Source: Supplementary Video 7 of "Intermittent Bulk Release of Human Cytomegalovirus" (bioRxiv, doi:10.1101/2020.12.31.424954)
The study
The authors use live fluorescence microscopy and correlative light and electron microscopy to study how HCMV particles acquire their envelope and leave infected human foreskin fibroblasts (HFF).

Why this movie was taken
It is one of two long time-lapse movies (Videos 6 and 7) following viral material late in infection. HFF cells were infected at an MOI of 1 with HCMV TB40 carrying two tags: pp150-SNAP (green), a capsid-associated tegument protein labelled with a far-red SNAP dye before imaging, and gM-mScarlet-I (magenta), a viral envelope glycoprotein. Live spinning-disk confocal imaging began at 72 h post-infection. Stacks of 8 µm in 1 µm steps were taken every 40 min; the single plane shown is the one closest to the coverglass. Single panel, both colours merged. The clock (hh:mm) runs from 00:00 to 16:00 over 25 frames. Scale bar 20 µm. White arrowheads were added by the authors. No drug treatment is mentioned.

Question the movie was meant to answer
How do the pp150 and gM signals in the plane nearest the coverglass change over many hours late in infection, and where and when?

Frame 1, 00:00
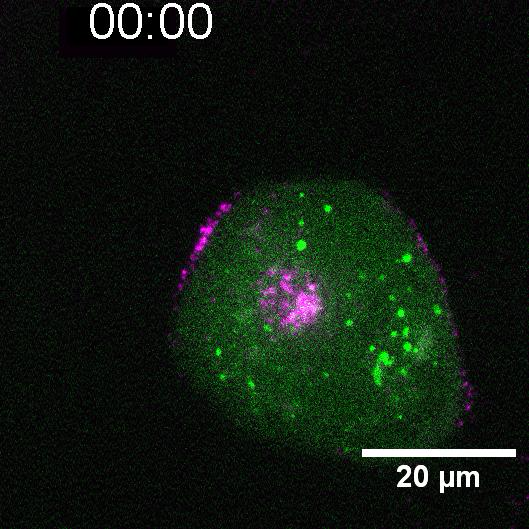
This fibroblast, three days into infection, is running HCMV's late assembly line. In HCMV generally, capsids are built in the nucleus, carry pp150 on their surface, and enter the cytoplasm, where they reach the viral assembly compartment, a juxtanuclear zone of rearranged Golgi- and endosome-derived membranes. There they bud into membranes bearing glycoproteins such as gM, which normally works in complex with gN, and the enveloped particles must then travel to the plasma membrane and be released by exocytosis. How they are carried out, singly or in bulk, is what long imaging of the coverglass-side plane can test, since material delivered to the basal membrane should appear here.

At the start, gM is concentrated in a granular central cluster about 8 µm across, probably the assembly compartment or its lower part, and in puncta along the cell edge, densest on one flank, suggesting that some gM has already reached the surface. The pp150 is diffuse through the cell body and also forms bright bodies, mostly on the side away from that flank. Many exceed single-virion size and show little gM, so they may be tegument-rich aggregates or clustered capsids. No large accumulation carrying both markers is evident at the basal surface yet.

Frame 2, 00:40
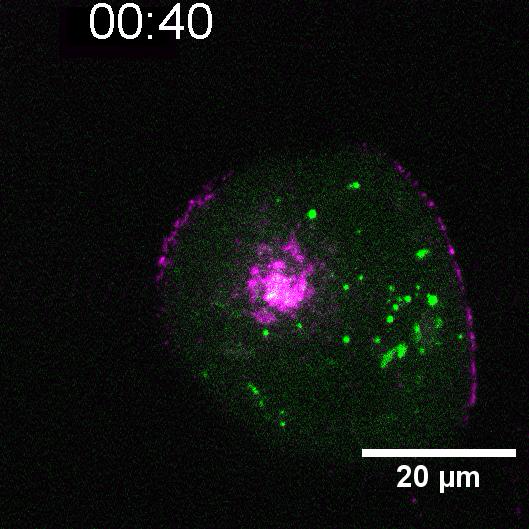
The central gM membranes are now more prominent: the cluster is brighter and more filled in, about 8-9 µm across, and short extensions reach out from its margin. Its palest core contains some pp150 signal, so capsids or tegument may be mixing with envelope membrane there, although this resolution cannot show budding. More glycoprotein-bearing membrane may have gathered in the compartment, but the cell's outline also widened and diffuse pp150 dimmed. A small change in cell height or focal level could produce part of all three changes, so one 40-min step does not establish net accumulation.

At the edge, gM has become more even: the dense patch on one flank has thinned, while the opposite flank now carries a more continuous beaded line. Most pp150 bodies persist but have shifted, and the elongated one has changed orientation. They still largely lack gM, which fits long-lived aggregates better than enveloped virions in transit. No large deposit carrying both markers has appeared at the basal surface.

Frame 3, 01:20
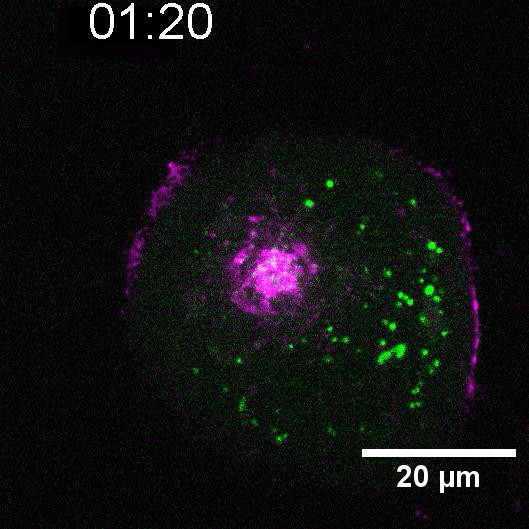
The gM-bearing membranes of the presumed assembly compartment have become more clearly layered. A dense core about 7 µm across now sits inside a broken arc of fainter membrane, taking the whole structure to roughly 11 µm. In HCMV generally, this compartment has endosomal membranes surrounded by Golgi-derived ones, so the arc may be part of that arrangement, either newly gathered or newly included in this plane. Pale specks in the core again suggest some pp150 there.

The cell's footprint has extended by about 4-5 µm on the flank nearest the cluster, so the cell is probably spreading, although a shifted focal level could also widen it. The gM there is now a broad, patchy band, so the evenness noted at 00:40 did not last. This band largely lacks pp150, fitting glycoprotein in surface membrane better than a mass of virions.

More small pp150 spots appear opposite the cluster, while the elongated body has barely moved. No large deposit carrying both markers is evident.

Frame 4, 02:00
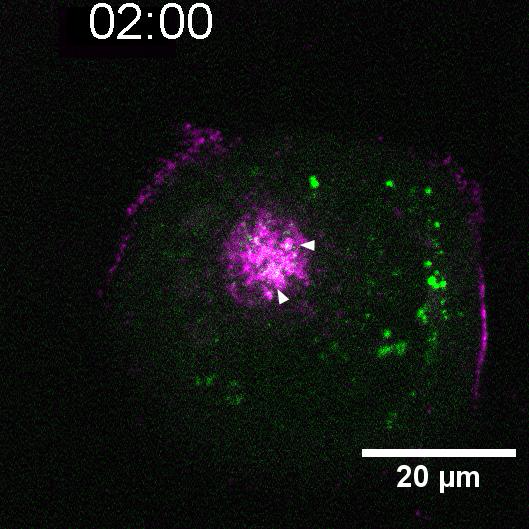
Inside the presumed assembly compartment, pp150 and gM now coincide in discrete spots. The authors' arrowheads mark two of them: one about 1-1.5 µm across, distinct in both markers, on the side facing the cell centre, and a larger, less distinct patch toward the lower margin. At that size they would be larger than a single virion (roughly 0.2 µm), so they could be many particles gathered in a shared membrane compartment, such as an enlarged endosome, particles already released beneath the cell, or capsids crowded against gM-rich membrane. Overlap alone cannot tell these apart or prove envelopment.

The layering seen at 01:20 has gone: core and arc now form one granular mass, about 11-14 µm across, so the arc was either transient or only briefly in this plane. The edge near the cluster has moved outward another 2-3 µm, supporting spreading, while its gM has thinned into a longer beaded line. Many pp150 bodies have dimmed, and the elongated one looks blurred and split into two lobes, as a small focal shift could produce. No dual-marker deposit has formed outside the compartment.

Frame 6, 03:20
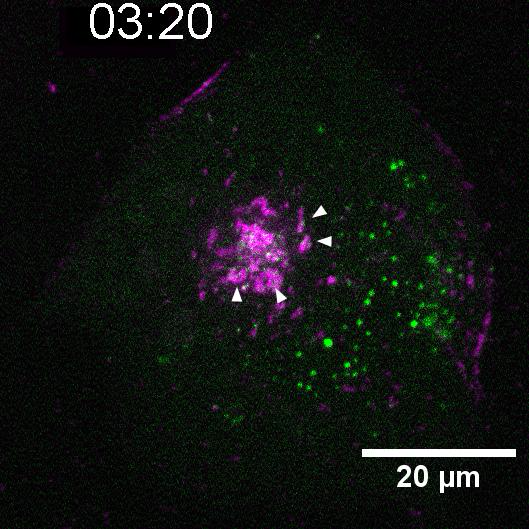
The assembly compartment now appears as separate gM-bearing bodies. By 02:40 rounded bodies, some ring-like, bordered its core; by 03:20 short, elongated ones lie around it, many empty of visible pp150. The arrowheads mark two rounded bodies of about 2-3 µm on the lower margin and two elongated ones near the edge facing the cell centre. The rounded pair has stayed within about 1.5 µm for 40 min and contains some pp150, which fits large membrane compartments gathering many particles, or clusters already released against the basal membrane. Envelopment is not shown.

The cell's leading edge has advanced by about 11 µm since 02:00, so it is clearly spreading. Specks on the bare glass beside the cell first became visible together at 02:40, so the plane now also lies closer to the coverglass, and part of this apparent break-up may be clearer sampling rather than dispersal.

The pp150 bodies are now mostly smaller, rounder and scattered, still lacking gM, and the largest cluster has become diffuse; the same change of plane may contribute. Edge gM has thinned to short lines, with no large dual-marker deposit outside the compartment.

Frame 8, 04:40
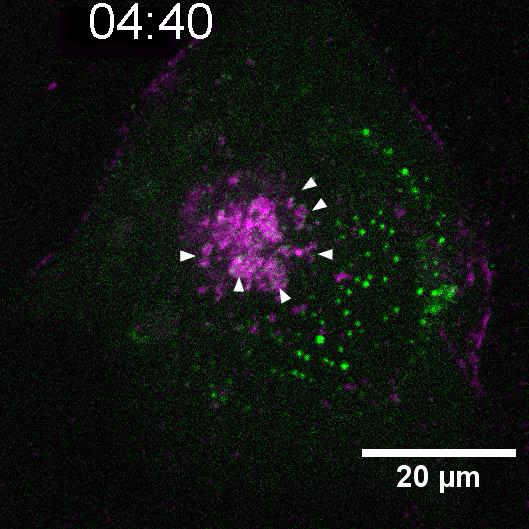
The assembly compartment is refilling with gM-bearing membrane. The separate bodies seen at 03:20 are packed into a nearly continuous granular mass about 14-17 µm across, with fainter gM added on its outer side, so the break-up was not lasting dispersal. Membrane may be arriving, but continued flattening could also bring more of it into this plane.

The two arrowed bodies on the lower margin have stayed nearly in place and now almost touch. Fine pp150 signal runs through both, consistent with many particles gathered in membrane compartments or lying together under the cell. The elongated gM bodies facing the cell centre are more dynamic: they bent or turned by 04:00, and by 04:40 small puncta and a short row occupy their region, some with faint pp150. Fragmentation, replacement or movement out of plane are all possible.

The gM-poor pp150 bodies remain scattered; the largest compact one moved only about 1 µm, so at least some are long-lived. The cell is still spreading: its apex advanced at least 6 µm and left the field, and the pointed flank beside the compartment moved out by 2-3 µm. No large dual-marker deposit has clearly formed outside the compartment.

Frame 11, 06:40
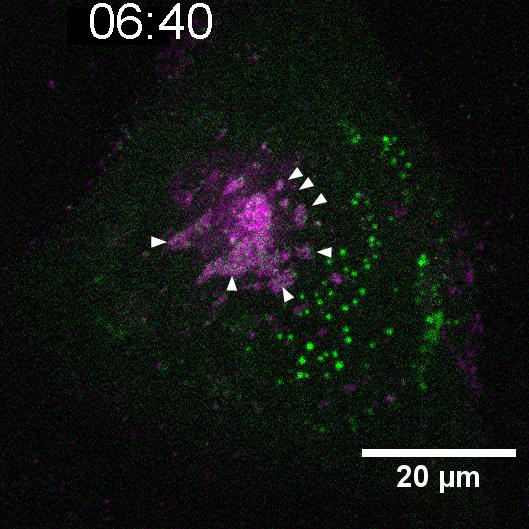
The assembly compartment is extending some of its larger gM-bearing bodies outward, toward the flank where the cell is spreading. The arrowed body on that side was rounded at 05:20 and opened into an irregular loop by 06:00. It is now a tapering process about 7 µm long, its tip some 3-4 µm farther out than at 04:40. One of the two long-lived bodies on the lower margin flattened at 06:00 and then drew into a similar wedge. Both carry some pp150, so membrane and capsid or tegument material are probably moving together, perhaps by microtubule motors. Stretching, fusion of neighbouring bodies, or tilting into this plane could look the same.

The cell edge on that flank has moved out by another 2-3 µm, so spreading may help draw these bodies out. The bodies facing the cell centre have instead held to within about half a micrometre since 04:40, so the remodelling is local; such fixed positions suggest attachment to something that does not move with the compartment, perhaps the basal membrane or the glass. Edge gM has faded on both flanks, at least partly by bleaching, since the brightest gM speck stuck to the glass has lost about a third of its signal since 04:40. The gM-poor pp150 bodies persist.

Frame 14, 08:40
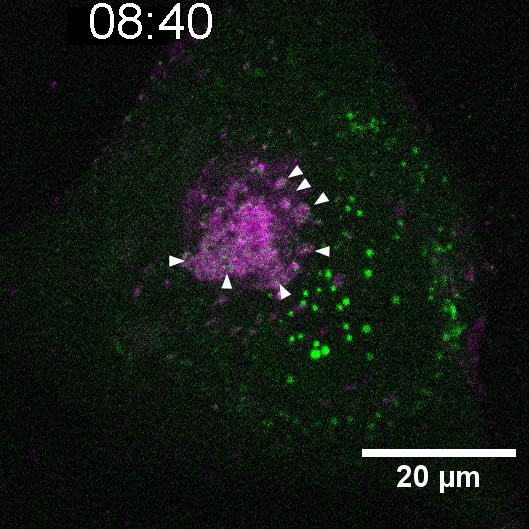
Material carrying both markers has spread along the compartment's lower margin in one rapid step. The mixed zone there was about 13 µm wide at 07:20, 15 µm at 08:00 and is now nearly 18 µm, and a strip on the spreading flank that was almost empty of both markers at 07:20 has filled with gM and pp150. Part of this comes from the tapering process, which had shortened and broken into smaller bodies by 07:20; these lay against the lower wedge by 08:00, with the former tip now some 3 µm inward and toward the lower margin. Particle-bearing membranes may be gathering or fusing at the compartment's edge, or a burst of particles may have been released beneath the cell there. One plane cannot separate these.

The bodies facing the cell centre have stayed put for two hours. One has rounded to about 2 µm, and its pp150 is nearly double the 04:40 level while its gM also rose, so particles are probably accumulating at a fixed site.

The gM-poor pp150 bodies are fewer, and two adjacent ones are now the largest and brightest, so they may be coalescing; merging itself is not resolved at 40-min intervals.

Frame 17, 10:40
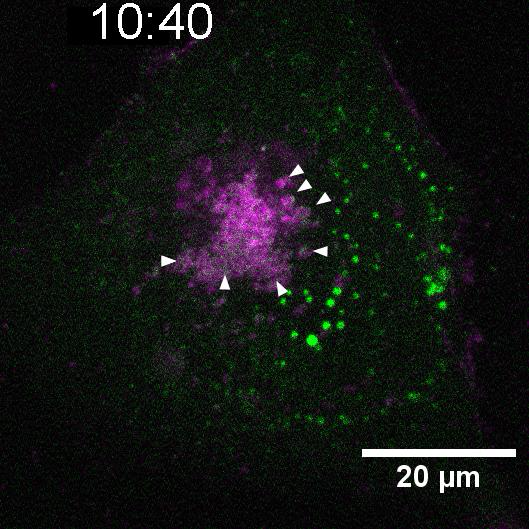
The upper part of the assembly compartment is reorganising while the mixed zone on its lower margin is retained. Lobed, gM-rich bodies with little visible pp150 fanned out from the upper flank by 10:00, and by 10:40 several are rounded and separated from a narrower core, so envelope membrane may be separating into vesicles or cisternae largely without capsids. The lower zone still carries fine pp150 speckle through its gM. After its rapid widening by 08:40 it has crept only about 1 µm outward, so addition there has slowed; the movie cannot tell whether its particles are held in membranes or already lie under the cell.

The bodies facing the cell centre remain within about half a micrometre of their earlier positions while the core beside them changes shape, so they are anchored independently of it. The pp150-rich one, round at 09:20, is now irregular and partly overlapped by gM lobes, and its pp150 has levelled off, so it is not filling steadily.

The two adjacent gM-poor pp150 bodies were still distinct at 09:20; by 10:00 a single larger one, at least 1.5 µm across, occupies their place, supporting coalescence. The others now mostly flank a sparsely dotted region beside the compartment, possibly the nucleus.

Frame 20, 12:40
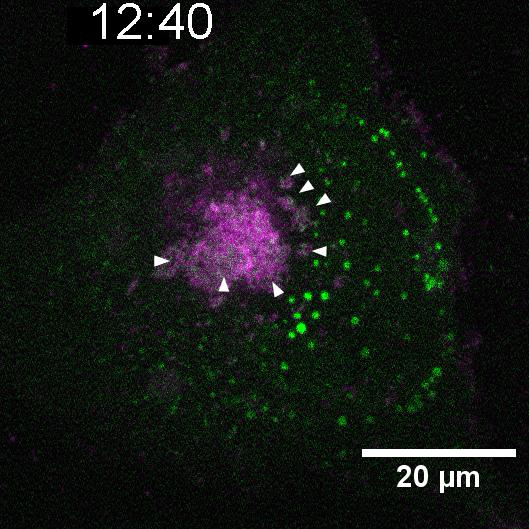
The core of the assembly compartment has become compact and rounded, about 10-12 µm across, and most of the gM-rich lobes on its upper flank have faded, leaving a dim halo and scattered puncta by 12:00. The separation I described at 10:40 was therefore transient; the lobes may have rejoined the core, dispersed or left this plane.

The bodies facing the cell centre stayed put while a gap opened between them and the core, so they now look like distinct structures left where they formed. Deposits under the cell would do this, as would compartments tethered to the basal membrane. Their gM has weakened relative to pp150, and the lowest looks ring-like. Part of that loss is bleaching: the brightest gM speck fixed to the glass outside the cell lost about a quarter of its signal over the same two hours, and one of these bodies about a third. A pool that receives no fresh gM would fade this way, whereas the core stays bright and so is probably replenished. The lower zone still holds mixed pp150 and gM, creeping outward by about 1 µm at its tip.

The largest gM-poor pp150 body moved about 2 µm toward the compartment but stayed separate from it. Other pp150 bodies line up in an arc, probably around the nucleus.

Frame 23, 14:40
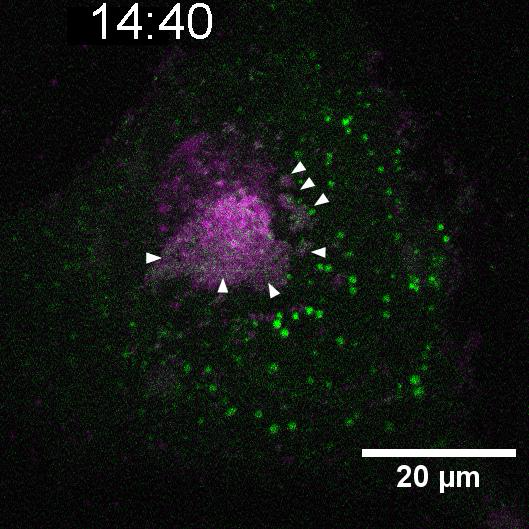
The compartment region now shows two domains. A dense, gM-rich core about 7-8 µm across sits above a broad lower zone, whose granular gM and pp150 have blended into an even mixture roughly 19 µm wide. That texture would fit many tightly packed particles, in membranes or released beneath the cell, though fine membranes blurred by the microscope could look the same. Its outer tip has crept about another 1 µm. Lobed gM with little pp150 has returned on the upper flank, so those membranes keep reorganising.

The bodies facing the cell centre remain in place, mostly pale in both markers, so they are retaining material. The gM-poor pp150 bodies regroup: a bright body near the far edge at 13:20 is a pair by 14:40, so some coalescence may be reversible clustering.

The cell is now withdrawing its far edge, by up to about 7 µm since 12:40, and leaves strands of gM outside the retreating margin, probably membrane still stuck to the glass. A faint rounded body about 4 µm across, weakly bright in both channels, lies away from the compartment. It has barely moved since 12:40 but travelled about 8 µm between 07:20 and 10:00, so it is inside the cell and is not deposited virus.

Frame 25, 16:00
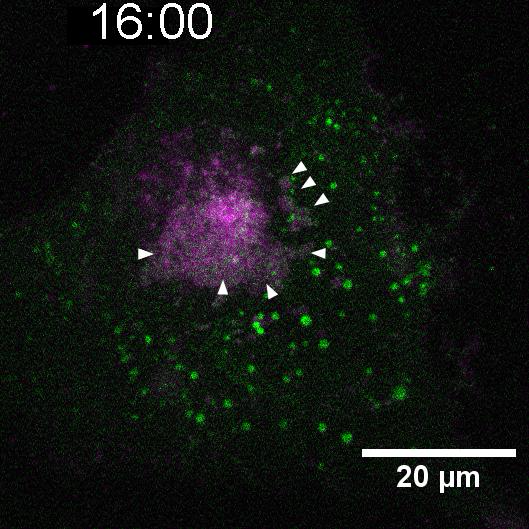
Material carrying both markers looks anchored near the basal surface while the cell around it moves. The far edge has withdrawn by up to another 4 µm, leaving gM-bearing strands on the glass, and gM-poor pp150 bodies drifted about 1-2.5 µm, most of all below the compartment. The bodies facing the cell centre barely shifted; they have kept within about half a micrometre since 04:40. That contrast fits virus already deposited beneath the cell, or compartments fixed to the basal membrane. In the authors' companion movie of the same virus, mixed patches like these stay in place while the assembly compartment moves on and lie exposed on the glass once the cell retracts, which favours deposition. Here the cell never uncovers them.

The lower zone has spread evenly into a sheet about 19-20 µm wide, its outer tip another 1 µm or so farther out, while the brightest gM core has shrunk to roughly 5 µm. Its outline holds, but granules within it cannot be followed between frames, so it may combine deposited particles with compartment membranes above them. Neither exocytosis nor envelopment is resolved.

Several adjacent pp150 bodies have been replaced by single larger ones, strengthening the case for coalescence.

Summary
In HCMV generally, pp150-bearing capsids gain their envelope at glycoprotein-rich membranes of a juxtanuclear assembly compartment, then leave by exocytosis. Here gM began as a granular cluster about 8 µm across at 00:00, probably that compartment or its basal part. The cell spread quickly until about 04:40 and more slowly afterwards on the flank beside the compartment, and its far edge withdrew after 12:40. The imaged plane also came closer to the glass at 02:40. By 02:00 pp150 and gM coincided in spots larger than single virions, and by 03:20 discrete micrometre-sized bodies surrounded the core. Those facing the cell centre stopped moving by about 04:40 and then stayed within about half a micrometre to 16:00. Tapering processes grew out at 06:40, and between 07:20 and 08:40 a mixed pp150-gM zone on the lower margin widened abruptly from 13 to 18 µm. It then crept to 19-20 µm by 16:00. gM-rich lobes on the upper flank came and went (10:00-14:40). Gathering at fixed sites fits this better than steady dispersal of single particles.

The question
The movie answers this partly. Material carrying both markers accumulates locally, at the margins of the assembly compartment, and unevenly in time: spots from 02:00, bodies from 03:20, a rapid step at 07:20-08:40, then slow growth. The area holding both markers roughly rose by half from 02:00 to 07:20 and changed little for several hours after that. The authors' caption reads the arrowed sites as release in short intermittent bursts over several hours. The fixed positions support this, and so does their companion movie (Video 6), where similar patches stay on the glass after the cell withdraws. In this movie the cell never uncovers the sites, so extracellular deposits and tethered compartments overlap in one plane. Envelopment, fusion with the plasma membrane and the moment of release are not resolved at 40-min steps, and the early spreading and change of plane contribute to the apparent growth before 04:40.

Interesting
1. The gM-poor pp150 bodies round up and seem to merge (09:20-10:40, 16:00), though some clusters separate again (13:20-14:40). They could be tegument condensates, clustered capsids or vesicle contents. Persistence is fairly certain, fusion moderately so. Faster imaging, FRAP, a capsid label and correlative electron microscopy would separate these.

2. The stationary bodies lose gM relative to pp150 (clearest at 12:40-16:00). Bleaching could explain most of it: the brightest gM speck fixed to the glass outside the cell lost about 70% of its signal from 04:40 to 16:00, and one stationary body about 65%. The compartment core stayed bright, so it is probably replenished while these bodies are not, as expected of material that has left the membrane supply. Membrane retrieval or acidification is not needed but not excluded; gM antibody staining and a pH sensor would test them. If free dye was washed out, new pp150 would be unlabelled, so a second SNAP dye could distinguish newly added material from redistribution.

3. Fixed sites beside a moving compartment suggest repeated delivery to the same patches of basal membrane: one body's pp150 nearly doubled between 04:40 and 08:40 without the body moving. Whether this is filling of a tethered compartment or repeated exocytosis onto one deposit is open. Surface antibody without permeabilisation, a pH-sensitive exocytosis reporter and TIRF would decide.

